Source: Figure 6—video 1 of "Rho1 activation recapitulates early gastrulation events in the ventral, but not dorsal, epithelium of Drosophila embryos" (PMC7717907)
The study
The authors use blue light to recruit a Rho1 activator (the DH domain of the GEF LARG) to the plasma membrane in chosen regions of living Drosophila embryos, and test how dorsal and ventral epithelial cells respond around the start of gastrulation.

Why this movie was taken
Most experiments in the study activate Rho1 before the ventral furrow forms; here it is activated in an embryo whose own furrow is already established. The view is of the ventral epithelium. The embryo expresses the optogenetic components and Myosin-Ch (mCherry-tagged myosin light chain, Sqh), shown in grey; brighter signal means more myosin. The yellow box marks the region exposed to 488 nm light. Laser scanning confocal, 40x objective. Single panel. The printed clock runs from 0:00 to 2:38, read as min:s (units not printed); about 8 distinct time points, so roughly 20 s apart. No scale bar is visible in the frames shown.

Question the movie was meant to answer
Does extra Rho1 activation in part of an already established ventral furrow affect tissue movement, inside or outside the box?

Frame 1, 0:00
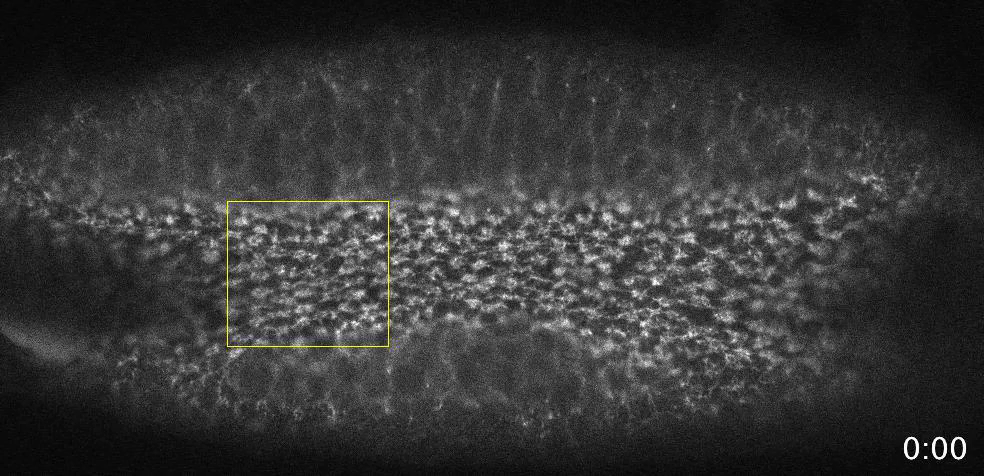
The presumptive mesoderm is already contracting: its ventral cells hold dense myosin patches on their apical surfaces, forming a continuous band along the embryo's long axis, while the flanking ectoderm shows only faint cell outlines. From other work, the transcription factors Twist and Snail switch on Fog/G-protein signalling and the receptor T48, which bring RhoGEF2 to the apical cortex. RhoGEF2 loads Rho1 with GTP; Rho1 then drives actin assembly through Dia and activates myosin through Rok. Pulses of contraction are ratcheted into smaller apices, and adherens junctions link the cells so that tension spreads, mostly along the long axis, and the sheet folds inward.

Many patches here sit in the middle of apices, and in the box they line up in lengthwise rows, consistent with cells narrowed more across the band than along it. From the box through the mid-trunk the band is broad and in focus at the surface, so it probably has not folded deeply. Beyond the box's other edge the midline is already dark and blurred between sharp flanks, so folding has probably begun there before any visible response to light.

Blue light will add LARG's DH domain to the membrane of the segment lying just ahead of that sunken part, raising Rho1 activity on top of the endogenous signal. Myosin in the box now resembles that in the mid-trunk furrow, a useful baseline. Extra contraction could speed local folding, pull in neighbouring tissue, or change little if Rho1 output is near its maximum.

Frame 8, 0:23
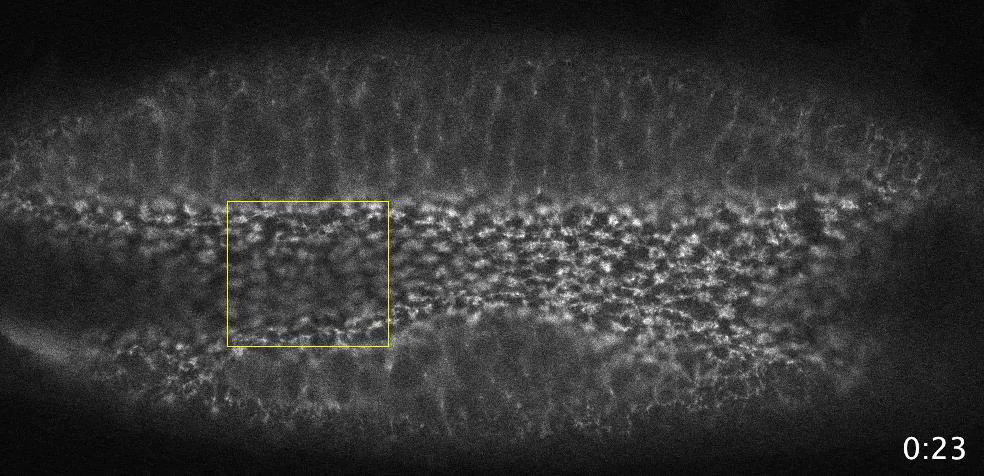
The mesoderm inside the box has begun to sink within 23 seconds, ahead of the furrow beside it. Its central myosin patches, crisp before, are now dim and blurred, while sharp patches persist in the cells along both flanks of the boxed furrow. That pattern fits apices dropping below the focal plane better than bleaching, which should also dim those flanks. Some loss of apical myosin cannot be excluded in a single plane.

The adjoining mid-trunk furrow, still in focus, changes only slightly, its rows tightening a little. The sharp difference near the box edge suggests that local Rho1 activation sped up the inward movement. LARG's DH domain probably adds Rho1-GTP to cells already primed by endogenous signalling, and the extra actomyosin tension tips a flat, tense sheet into a fold. Natural timing differences along the furrow could contribute, since tissue on the box's other side was already less in focus at 0:00. The boxed ectodermal borders have barely moved inward, so bending precedes obvious closure.

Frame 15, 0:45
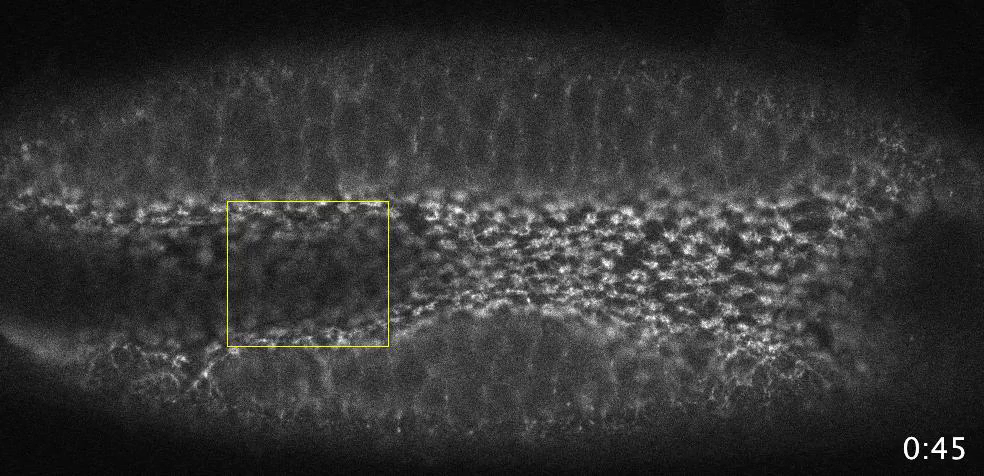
The boxed mesoderm keeps sinking, and the fold now spreads beyond the illuminated cells. Myosin patches that were still faintly visible mid-furrow have almost vanished, and the in-focus strips along both flanks have thinned to a few cell rows, so cells nearer the mesoderm edge are now following the midline down. Those remaining rows keep sharp, bright myosin, which again favours descent over myosin loss.

On the mid-trunk side, the first unlit cell columns have also blurred and darkened, while farther along patches remain crisp. Adherens junctions probably transmit a downward pull from the sinking tissue, though light scatter or those cells' own contraction could contribute. At the surface, however, neighbours on both sides slide along the axis away from the box, not toward it. The sheet is therefore lengthening slightly across the lit segment, perhaps because contracting tissue on either side pulls on it.

The boxed borders have hardly closed in, so deepening outpaces narrowing there. Beside the unlit furrow, one flank and the ectoderm behind it have begun to draw toward the midline, as expected for cells pulled by contracting mesoderm.

Just outside a box corner, scattered myosin has gathered into branching lines leading toward the furrow, perhaps junctions under new tension or a separate fold starting.

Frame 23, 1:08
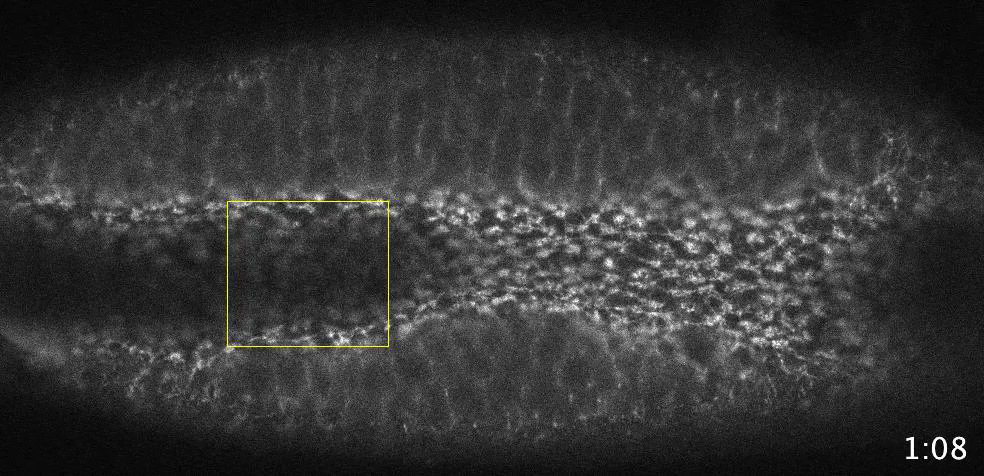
The sinking front moves farther into the unlit mesoderm while visible change in the lit segment slows. Midline patches beside the box have blurred and dimmed over about another third of a box length, a larger step than in the previous interval, and the loss of focus fades with distance. That suits each sinking group bending the next through adherens junctions, although those cells carry their own apical myosin and Fog/RhoGEF2 signal.

Farther from the box, apices keep crisp, separate myosin patches elongated along the axis, without a clear change in their arrangement. The band there still draws in along one flank, and tissue on both sides of the box again slides away from it along the axis. At the end of the furrow farthest from the light, more myosin-bearing apices have come into focus. They may be gaining myosin, or the curved ventral surface may be flattening into the focal plane; a slow change of focus is also possible.

The boxed mesoderm was already mostly below focus, so a single plane cannot show how much deeper it goes. Its flanks keep sharp myosin and barely move. The branching myosin lines near the box corner have dispersed into scattered clusters, which argues against a lasting separate fold.

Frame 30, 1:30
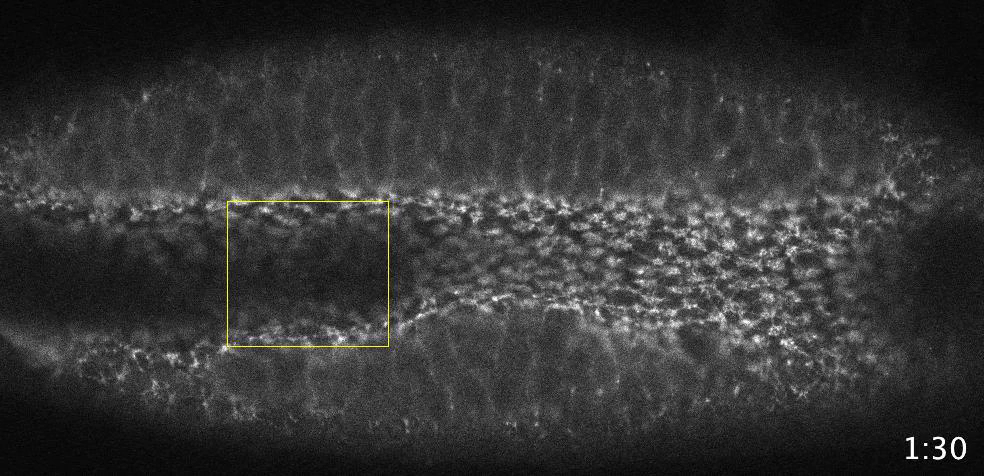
The fold now reaches well past the illuminated cells, as unlit mid-trunk mesoderm sinks farther. Its midline myosin patches have softened and dimmed over more than a box length, while its flanks stay sharp, the same pattern that marked descent in the box. The blur fades with distance from the box, which suits sinking tissue pulling successive neighbours down through adherens junctions. The endogenous Fog/RhoGEF2 programme could produce the same progression unaided: in unperturbed embryos the furrow also deepens first in the middle and spreads toward the poles, although apical myosin and constriction do not travel as a wave (PMC9187723).

Farther away, apices remain in focus and keep strong, separate myosin patches, and the in-focus band still reaches a little farther toward the end most distant from the light.

The boxed fold changes little, with neither flank closing noticeably. The unlit furrow does narrow, because one flank keeps drawing toward the midline with the ectoderm behind it, while the opposite border holds its place. The cells near the box corner show a net-like myosin pattern without folding.

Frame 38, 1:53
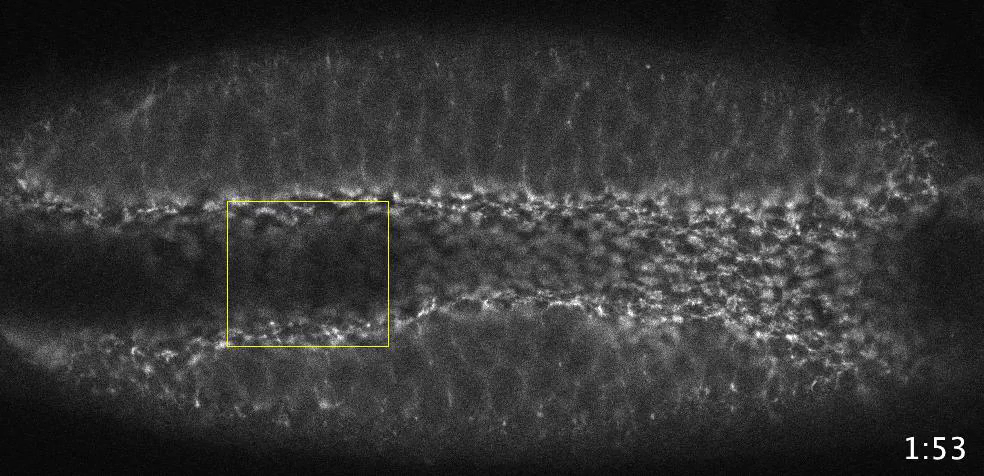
The unlit mid-trunk mesoderm keeps folding, and the sinking front moves a few more cell columns away from the box. At its leading part, midline myosin patches that were soft but distinct at 1:30 have faded into haze, while the flanking rows stay sharp, so the apices there are probably still descending rather than losing myosin. The front advances from the box side, as expected if each sinking group bends its neighbours through adherens junctions. Those cells already carry apical myosin, however, so their own Fog/RhoGEF2 programme could be doing much of the work, and without an unlit control the two cannot be separated.

Along one edge of this sinking segment, myosin forms a nearly continuous bright line at the mesoderm–ectoderm border, probably marking the lip of the fold under tension. Farther away, cells still contract at the surface, and one flank draws slightly toward the midline. The boxed flanks show little further closure, so the visible progress is now mostly outside the illuminated region.

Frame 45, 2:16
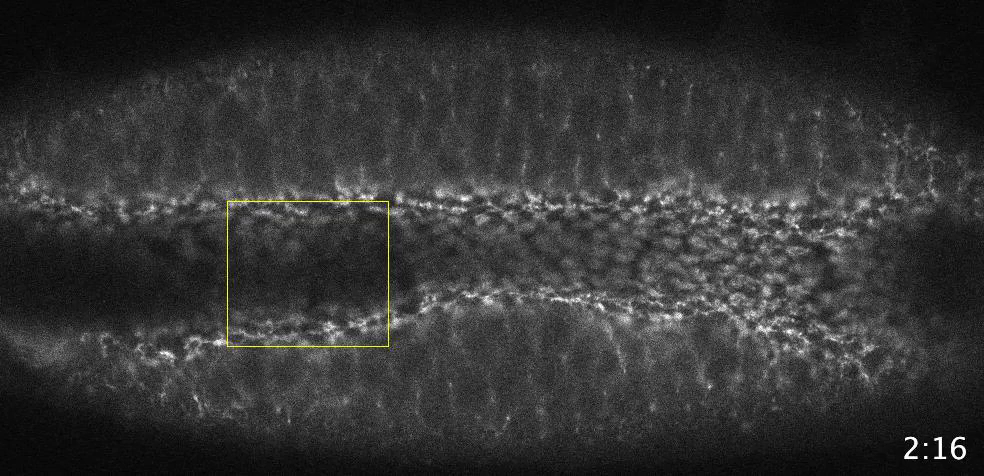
The sinking has reached the last mesoderm that was still contracting at the surface. Far from the box, midline myosin patches that were crisp at 1:53 have softened and dimmed across nearly the whole remaining patch, while rows along both flanks stay sharp. Myosin is still visible in those apices, so they have probably dropped only slightly. The blur also deepens at the end of the band farthest from the light, so a wave from the box cannot easily explain all of it. That strengthens the case for the endogenous Fog/RhoGEF2 programme, with mechanical pull probably adding to it.

Along one mesoderm–ectoderm border, the bright myosin line now looks more continuous and extends along the boxed flank, where several rows of clusters have thinned. Cells there have probably rolled over the lip, leaving a narrow row under tension. That border keeps moving slowly inward, most clearly at the far end of the unlit furrow, while the opposite border stays nearly in place. The ectoderm behind both borders is drawn toward the midline, as when invaginating mesoderm pulls on it (PMC11081494), so the tissue is closing modestly as well as deepening.

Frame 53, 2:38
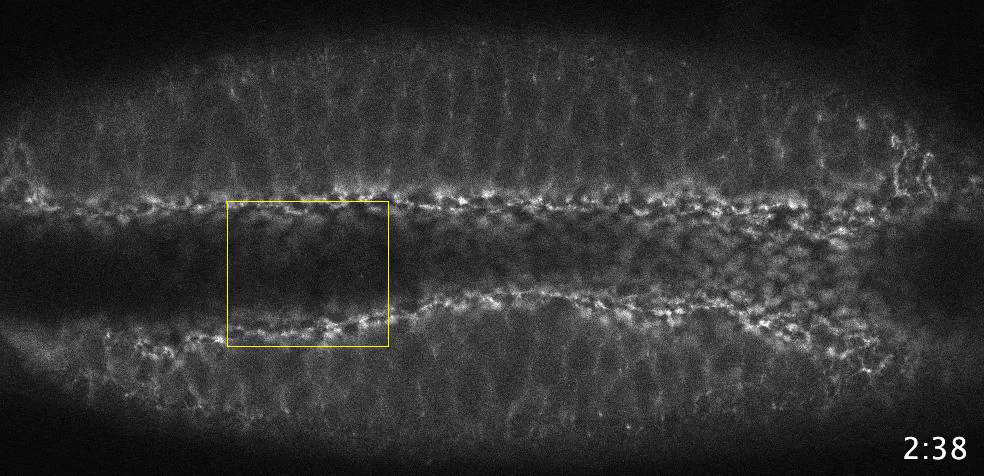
The mesoderm is completing its inward sinking along nearly the whole visible furrow. In the unlit segment, midline apices that still showed soft myosin patches at 2:16 have faded into haze, and the front has advanced by roughly half a box length or more. Only a small group at the end farthest from the light keeps recognisable, blurred patches. The last cells to sink are thus those farthest from the box, so the far-end blur I stressed at 2:16 is weaker evidence against spread from the box; surface curvature there may contribute.

Several flanking rows beside the newly sunken cells have thinned into narrow, bright myosin lines, probably as more mesoderm rolls over the lip. The ectoderm on both sides continues toward the midline, but only one border of the unlit furrow has clearly moved in with it since the start, by roughly an eighth of the box's length and somewhat more at the far end. The boxed segment changes little.

Overall, folding was already under way beyond one side of the box, began next in the lit cells and then spread into the unlit furrow. This is consistent with local Rho1 activation hastening descent and mechanically recruiting neighbours, but also with a natural front passing through. Endogenous Fog/RhoGEF2 contraction remains an alternative for the unlit tissue without a control.

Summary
Ventral mesoderm folds because Fog/T48 signalling, known from other work, brings RhoGEF2 to cell apices, where Rho1-GTP activates myosin and actin assembly. Adherens junctions couple the cells, so their contraction can bend the sheet. Blue light adds LARG's DH domain as a second Rho1 activator.

At 0:00, apical myosin already filled a broad contracting band, with the part beyond one side of the box below focus. By 0:23 the boxed midline apices had blurred, and by 0:45 they had nearly vanished, while flanking cells kept sharp myosin and ectodermal brightness held steady. This suggests descent rather than bleaching or general myosin loss. From 0:45 onward, unlit mesoderm faded progressively outward from the box. By 2:38 only a blurred patch remained at the far end, and myosin formed narrow lines along both borders.

Convergence was modest and one-sided. One unlit flank moved inward throughout, by about an eighth of the box's length and more at the far end, while the opposite flank stayed put. The boxed flanks moved less, and one shifted slightly outward. Ectoderm on both sides drew toward the midline.

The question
Partly answered. Inside the box, inward movement began within 23 seconds, with a sharp transition at the box edge, and was pronounced by 0:45, while unlit mid-trunk cells remained in focus. Such speed is plausible: another blue-light system recruits its cargo to the membrane in seconds (PMC8896829). Outside, sinking spread away from the box from 0:45 to 2:38. Both fit extra Rho1 activation hastening descent and neighbours being pulled down. Surface tissue was not drawn toward the box along the axis; it slid away on both sides.

Cause is not established, though. Tissue on the box's other side was already below focus at 0:00, so a natural folding front could have passed through the box and onward. Boxed cells lost about half their sharpness in one interval, much as unlit cells did later, so the evidence favours earlier sinking more than faster sinking. No clear myosin gain appears in the lit cells, no unlit control or pre-light interval is shown, and one focal plane cannot measure depth. A slow focus change could add to the later blur, but not to the early step at the box edge. The furrow continued folding without obvious disruption.

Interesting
1. The sinking front advances along the furrow, cell group by cell group. Junctional tension could recruit successive neighbours, or this could be normal propagation; in unperturbed embryos the furrow spreads toward the poles without a travelling wave of myosin (PMC9187723). I am confident of the progression, not the cause. Unlit and light-only controls, a box at the opposite end, or laser cuts ahead of the front, with fast depth imaging, would separate these.

2. Tissue lengthens by roughly a tenth across the lit segment and its surroundings, as neighbours slide apart, mostly after 0:23. Contracting tissue on either side could be stretching it, or early axis extension could contribute. I am confident of the movement and unsure of its cause. Tracking membranes with the box in different positions would test it.

3. Myosin forms a nearly continuous line at one mesoderm–ectoderm border by 1:53, and along both by 2:38. It could be a tension-bearing cable, or simply rows crowded at the fold's lip. I am unsure which. Recoil after laser cutting, with E-cadherin and Snail markers, would distinguish them.

